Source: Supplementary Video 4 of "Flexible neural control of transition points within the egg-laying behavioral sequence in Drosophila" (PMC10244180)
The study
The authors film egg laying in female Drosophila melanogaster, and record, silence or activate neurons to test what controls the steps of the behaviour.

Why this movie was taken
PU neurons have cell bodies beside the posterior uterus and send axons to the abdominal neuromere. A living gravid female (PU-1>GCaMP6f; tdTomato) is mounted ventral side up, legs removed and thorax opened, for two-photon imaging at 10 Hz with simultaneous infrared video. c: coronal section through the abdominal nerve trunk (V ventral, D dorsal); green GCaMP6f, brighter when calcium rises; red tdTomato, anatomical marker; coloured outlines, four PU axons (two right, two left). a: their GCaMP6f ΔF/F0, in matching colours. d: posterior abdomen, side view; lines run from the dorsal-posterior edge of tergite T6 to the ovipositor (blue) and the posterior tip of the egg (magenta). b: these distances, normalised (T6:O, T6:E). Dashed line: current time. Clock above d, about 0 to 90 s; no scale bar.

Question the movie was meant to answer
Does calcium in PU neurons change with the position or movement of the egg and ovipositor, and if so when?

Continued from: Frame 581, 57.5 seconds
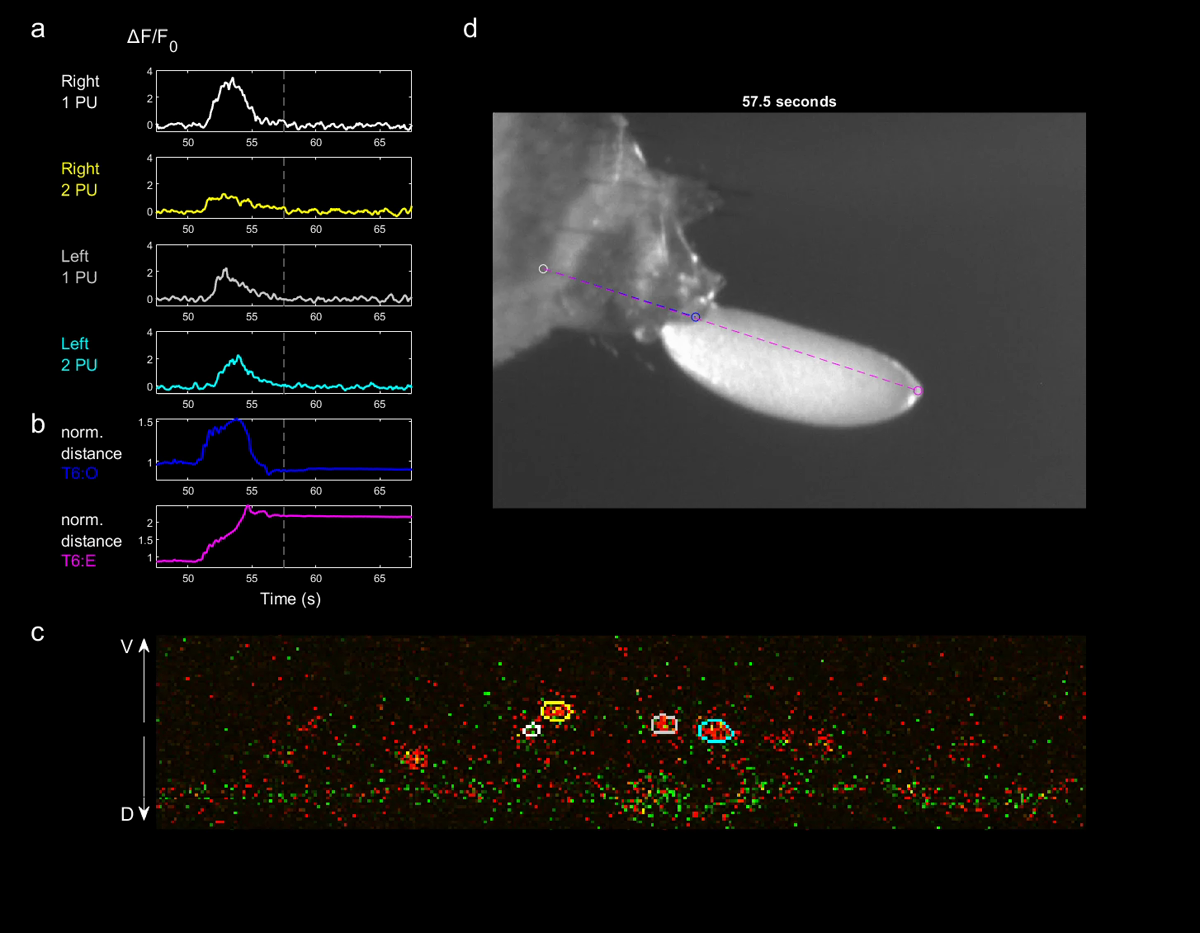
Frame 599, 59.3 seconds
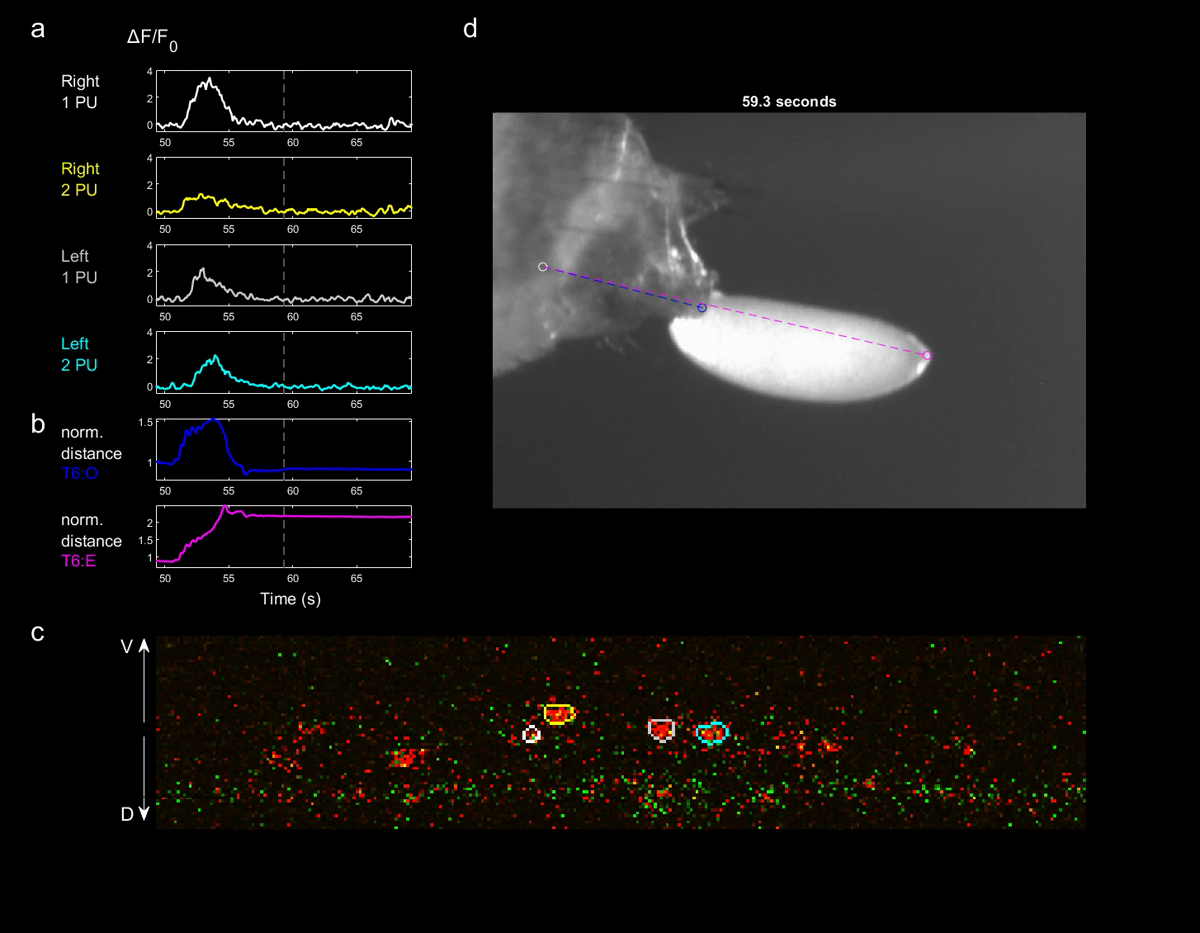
The female holds the nearly delivered egg at her outlet and swings it, without pushing it farther out. T6:E stays near 2.2 and T6:O near 0.9. The egg tilts slightly away from the body's long axis until about 58.3 s, then swings back past its starting angle, fastest after 59 s. The ovipositor shifts with it, so small body-wall muscle contractions are probably bending the terminalia, with the egg following passively from its front end.

A female normally inserts her ovipositor into soft substrate, which may help pull the egg free; with nothing here to grip the shell, the stall may partly reflect this preparation.

All four PU axons stay within noise throughout the swing, with tdTomato still marking them, and Right 2's small residual signal fades to baseline. Even the neuron with the lowest apparent threshold ignores this bending, again favouring uterine tension during a push over movement of the terminalia or a hanging egg's pull.

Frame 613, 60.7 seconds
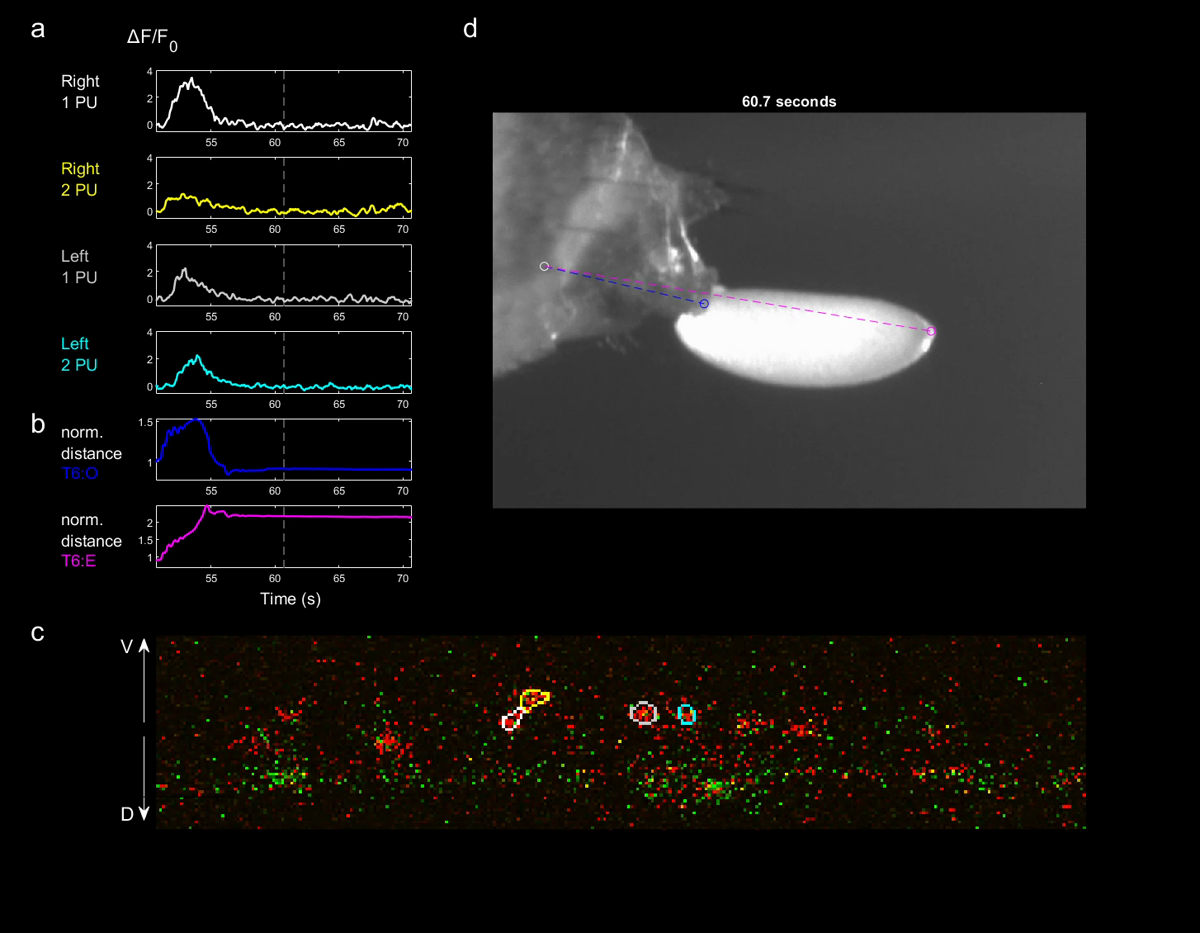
The female's terminalia shift only slightly, and the nearly delivered egg keeps turning, still attached by its front end. The egg pivots toward the body's long axis at about 6° per second, nearly stops at about 60.1 s, then turns on at roughly 3° per second, while T6:O stays near 0.9 and T6:E near 2.2, so no new expulsive push is under way. The ovipositor shifts far less than the egg's free end, so the egg is mostly turning about its attachment. A pause followed by renewed turning does not look like simple elastic or viscous settling. Small adjustments of body-wall muscle probably contribute, although relaxing muscle tone could carry part of the movement.

All four PU axons stay within noise. The axons shift together within the nerve trunk section, and tdTomato keeps them identifiable, so this small tissue movement neither hides them nor creates an apparent calcium signal. An attached egg and a drifting outlet still provide no detectable stimulus to these neurons.

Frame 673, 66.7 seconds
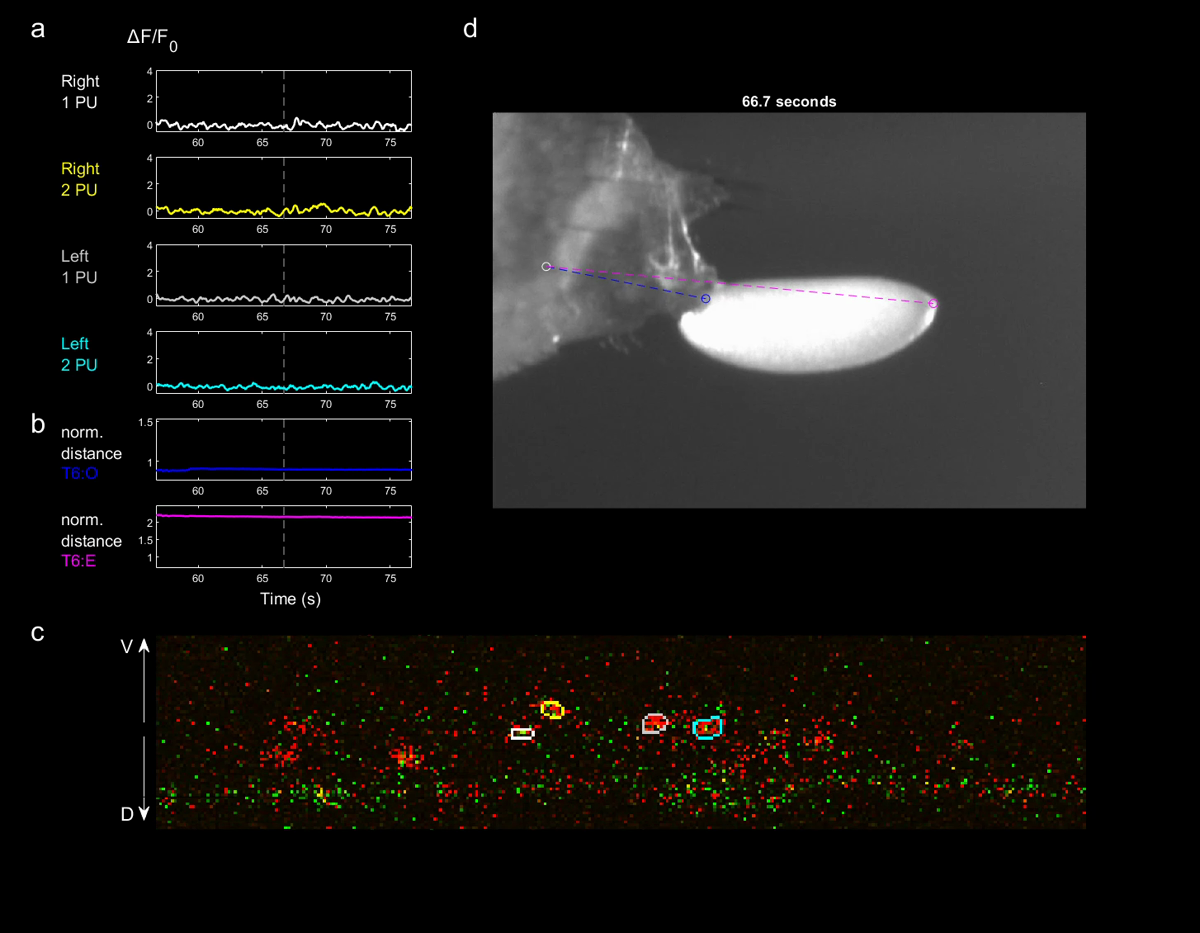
The female makes no new expulsive push, and her egg stays attached at the outlet by its front end while T6:O holds near 0.9 and T6:E near 2.2. The egg keeps turning at about 2-3° per second until about 62.1 s, then halts and holds its angle for about 2 s before creeping on in the same direction. From about 65.3 s the ovipositor and surrounding terminalia shift slightly and the egg tilts another 2° or so with them. A fairly abrupt halt and a later restart again point to small body-wall muscle contractions more than to passive settling alone.

All four PU axons remain within noise, including during this small shift, with tdTomato marking their positions. PU calcium was equally low when the egg rested inside the uterus, so this silence cannot by itself tell the abdominal neuromere that the uterus is empty. It fits a signal of strain during pushing better than one of egg presence. The pause since the push is no longer than some earlier rests, so it does not yet show that the drive to push has ended.

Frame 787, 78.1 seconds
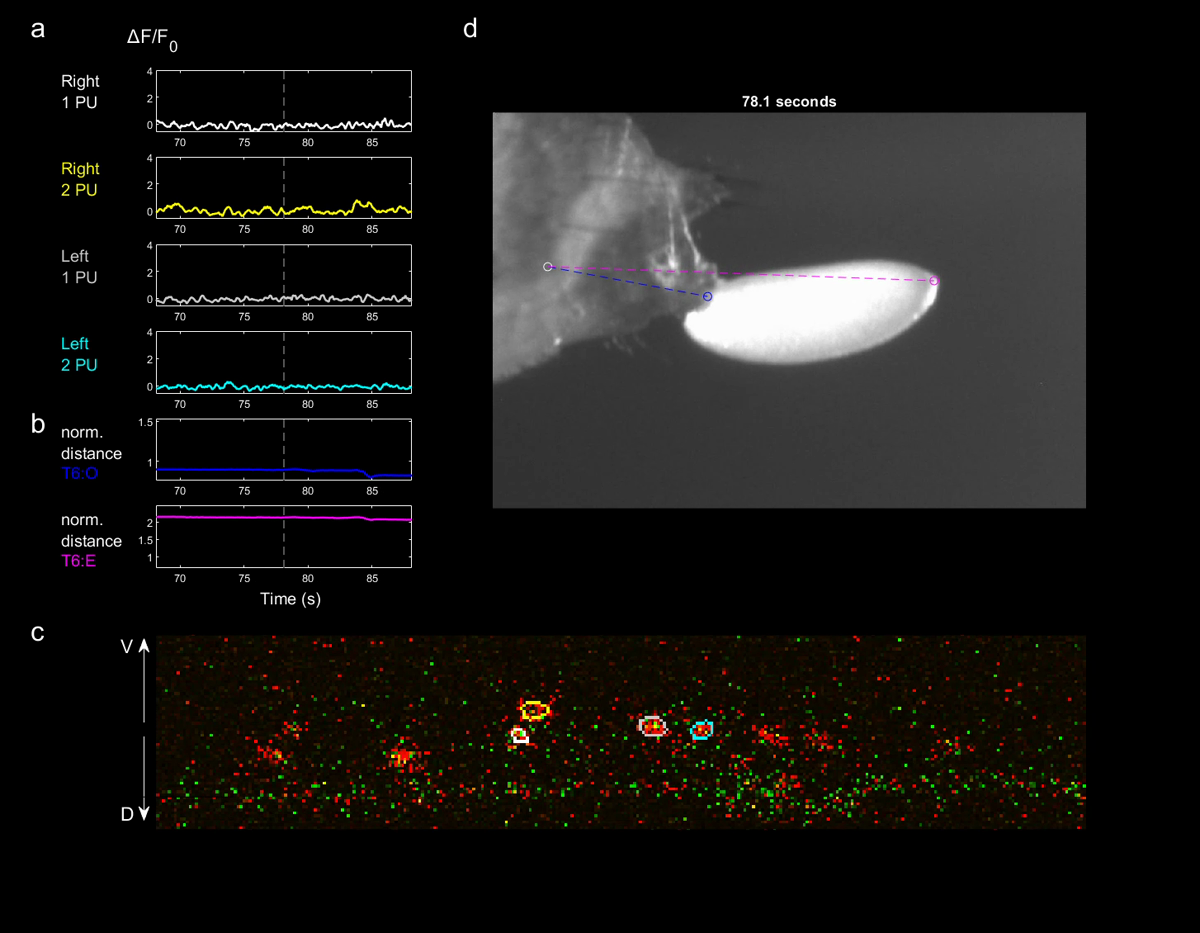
The female still makes no expulsive push, and her egg stays attached at the outlet: T6:O holds near 0.9 and T6:E near 2.2. More than 20 s have passed since the last push, longer than any earlier rest in this movie. With the uterus largely emptied, the drive to push has probably fallen, although one egg cannot show this. The egg tilts about 3° away from the body's long axis between 67.7 and 69.1 s, pivots back past its start mostly between 69.3 and 70.5 s, then rocks by a few degrees. Small muscle contractions probably move it, since passive settling would not reverse direction.

Right 2 shows a low hump, about 0.5 ΔF/F0 near 69.5-70 s, and Right 1 a brief blip near 67.8 s; the left pair stays flat. Both are barely above noise, but Right 2's is a little over half its first weak-push peak and occurs without measurable extension. It rises during and just after the egg's outward tilt, so a slight uterine or body-wall contraction could cause both. Right 2 may therefore not ignore such movement altogether, yet the later, smaller rocking brings no clear response.

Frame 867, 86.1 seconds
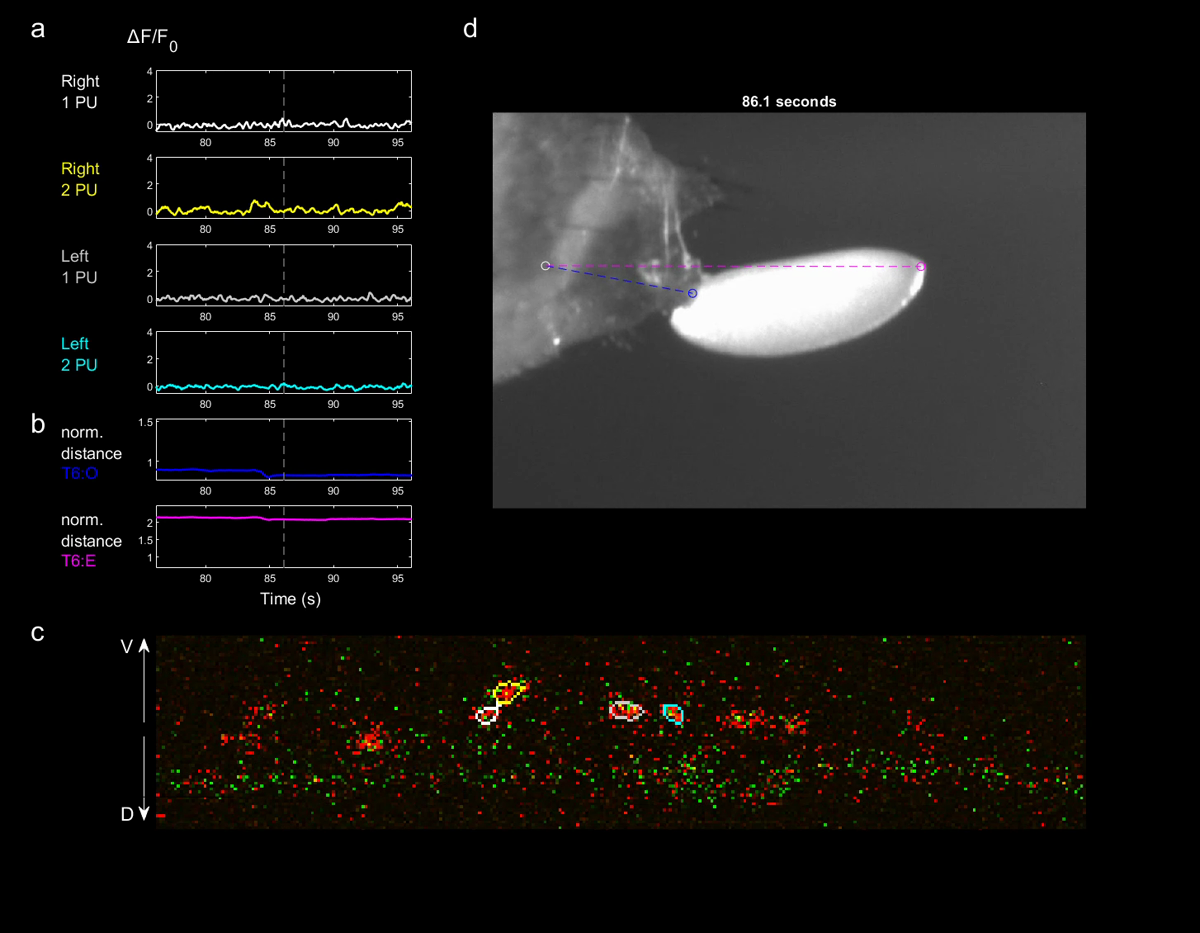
The female draws her ovipositor slightly inward, carrying the almost fully delivered egg with it, and still makes no expulsive push. The movement starts earlier than the retraction: from about 82.5 s the egg swings some 7° away from the body's long axis, with no change in T6:O. T6:O then drops from about 0.9 to 0.8 between 84.2 and 84.8 s and recovers only a little, and the egg swings back by about 6° over the next second. T6:E dips slightly, so the egg is still attached by its front end. A brief contraction of body-wall muscle that bends and then resets the terminalia probably caused this sequence.

Right 2 alone shows a bump of about 0.7 ΔF/F0, somewhat below its first weak-push peak. It starts near 83.5 s, after the egg begins to swing and before the retraction. Ovipositor extension is therefore probably not necessary for Right 2 activity. A contraction of the uterus or nearby muscle could strain its endings and move the egg together, though one small bump cannot show this. The axons also shift in the section, so a motion contribution is possible. The other three axons stay within noise, consistent with their higher thresholds.

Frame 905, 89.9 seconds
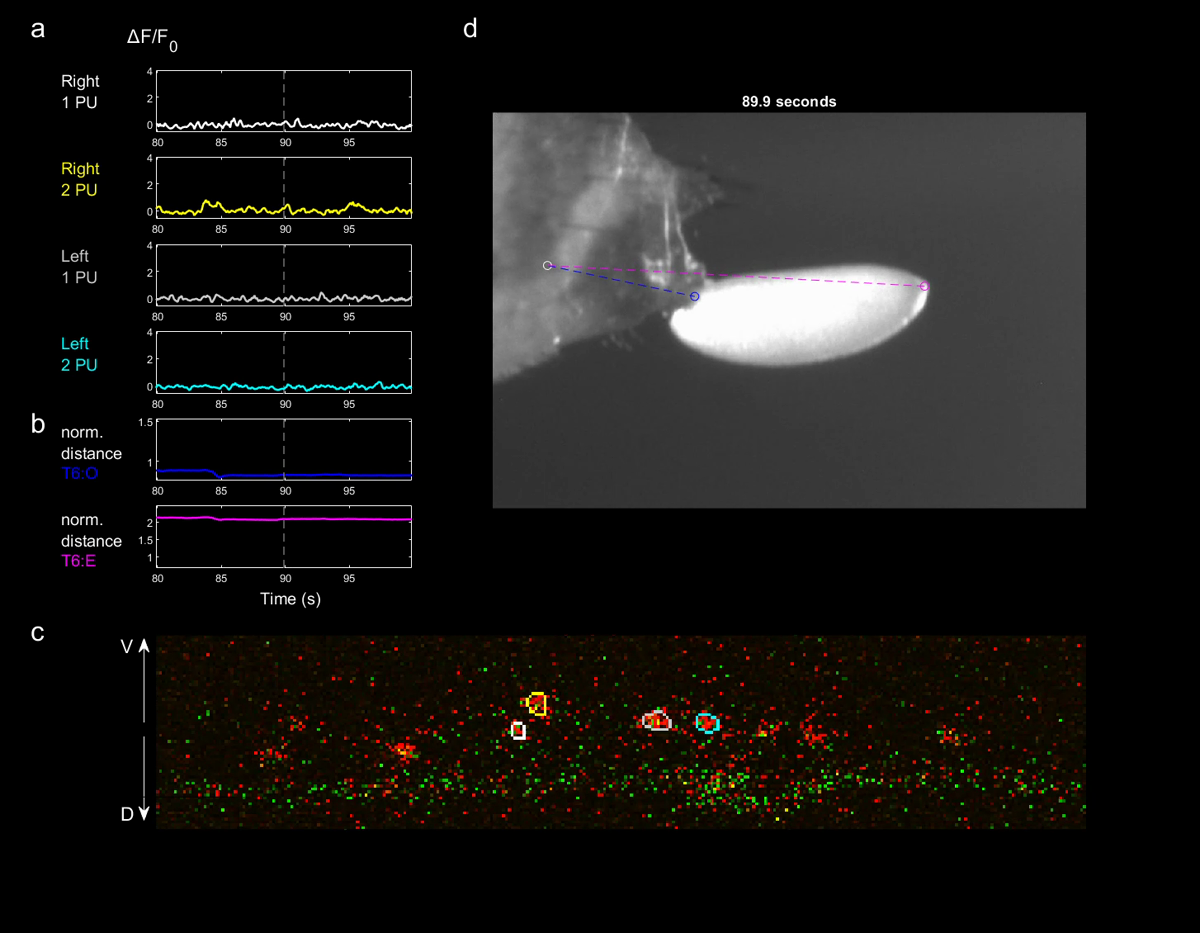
The female makes no further expulsive push, and her egg is still attached at the outlet by its front end when the video ends. The egg pivots slowly one way by a few degrees until about 89.3 s, then swings back roughly twice as far within 0.6 s. The terminalia shift with it while T6:O stays near 0.8 and T6:E near 2.1, so a brief body-wall contraction probably bent the outlet without pushing.

Three PU axons stay within noise, and Right 2 shows at most a small bump near 90 s, barely above its fluctuations. The plotted traces run past the video and show Right 2 reaching about 0.6 ΔF/F0 near 95 s with both distances flat, so its weak activity can occur without measurable displacement.

Overall, PU calcium rises during outward pushes, whether or not they succeed, and begins to fall before retraction or delivery is complete. This fits sensing of uterine tension or strain better than egg position, though tension was not measured and only one egg was laid here.

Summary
This gravid female pushes the egg in her uterus toward the outlet, probably with uterine and body-wall muscle, while PU axons carry calcium signals along the nerve trunk. A push before the movie starts raises calcium in all four axons. Weak pushes at about 11 and 20 s raise it clearly only in Right 2. A strong push from about 31 s recruits all four, but it fails: the right axons quiet by about 38 s, with Left 2 halving alongside them, and the egg slides back from about 39 s. After about 10 s of rest and resetting, another strong push starts near 51 s. Right 2 responds first, then the others as the egg emerges. The left pair is falling by 54.3 s, while the egg is still advancing through the stretched outlet, and the right axons follow by about 55 s. The ovipositor recoils off the egg, which stays attached by its front end to the end at 90 s. No further push follows, and PU axons stay near baseline except for small, mainly Right 2, bumps.

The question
Partly. PU calcium does change with egg and ovipositor movement: it rises during outward pushes, graded with their strength (11.5, 22.9, 34.3 and 51.9-53.9 s). It does not simply follow position. Axons are quiet with the egg resting inside (0.1-11 s, 50.9 s) and mostly quiet with it hanging outside (59.3-89.9 s), Right 2 is nearly silent in a second nudge as large as one that excited it (13.4 s), and the left pair falls while the egg still advances (53.9-54.5 s; Right 1 is hard to read there because its outline slips). Retraction evokes no clear response (39.5, 56.1 s). In a different female (Supplementary Video 5), ovipositor extensions to T6:O of about 1.3-1.5 after laying evoke no clear response, whereas an extension of only about 1.1 with an egg inside excites all four axons. Extension alone is therefore not the stimulus. Loading of the posterior uterus by the egg during a push is the best guess, but tension was not measured and GCaMP6f blurs timing. One female laying one egg cannot show what PU activity does for behaviour.

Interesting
1. Right 2 responds to weak pushes and leads strong ones, while Right 1 responds later but more strongly. PU neurons may divide the range of uterine load. Moderately sure for this female; different GCaMP6f levels could contribute. Test: inflate the uterus in steps while imaging identified PU neurons and tracing their endings.

2. Right 1, Right 2 and much of Left 2's signal fall together around 37-38 s, before the failed push is fully withdrawn. Loss of PU input could end a push, or muscle relaxation could silence PU neurons. The order is fairly clear, the cause unknown. Test: silence or activate PU neurons optogenetically mid-push while recording uterine muscle calcium.

3. Right 2 shows small bumps near 69 and 84 s without ovipositor extension, each as or just after the hanging egg tilts away from the body axis, and the second before a slight retraction. They could report uterine or body-wall contractions after delivery. Low confidence: they are near noise, axons shift, and a similar tilt near 58 s brings no bump. Test: image PU axons and uterine muscle together after laying, correcting for motion with tdTomato.

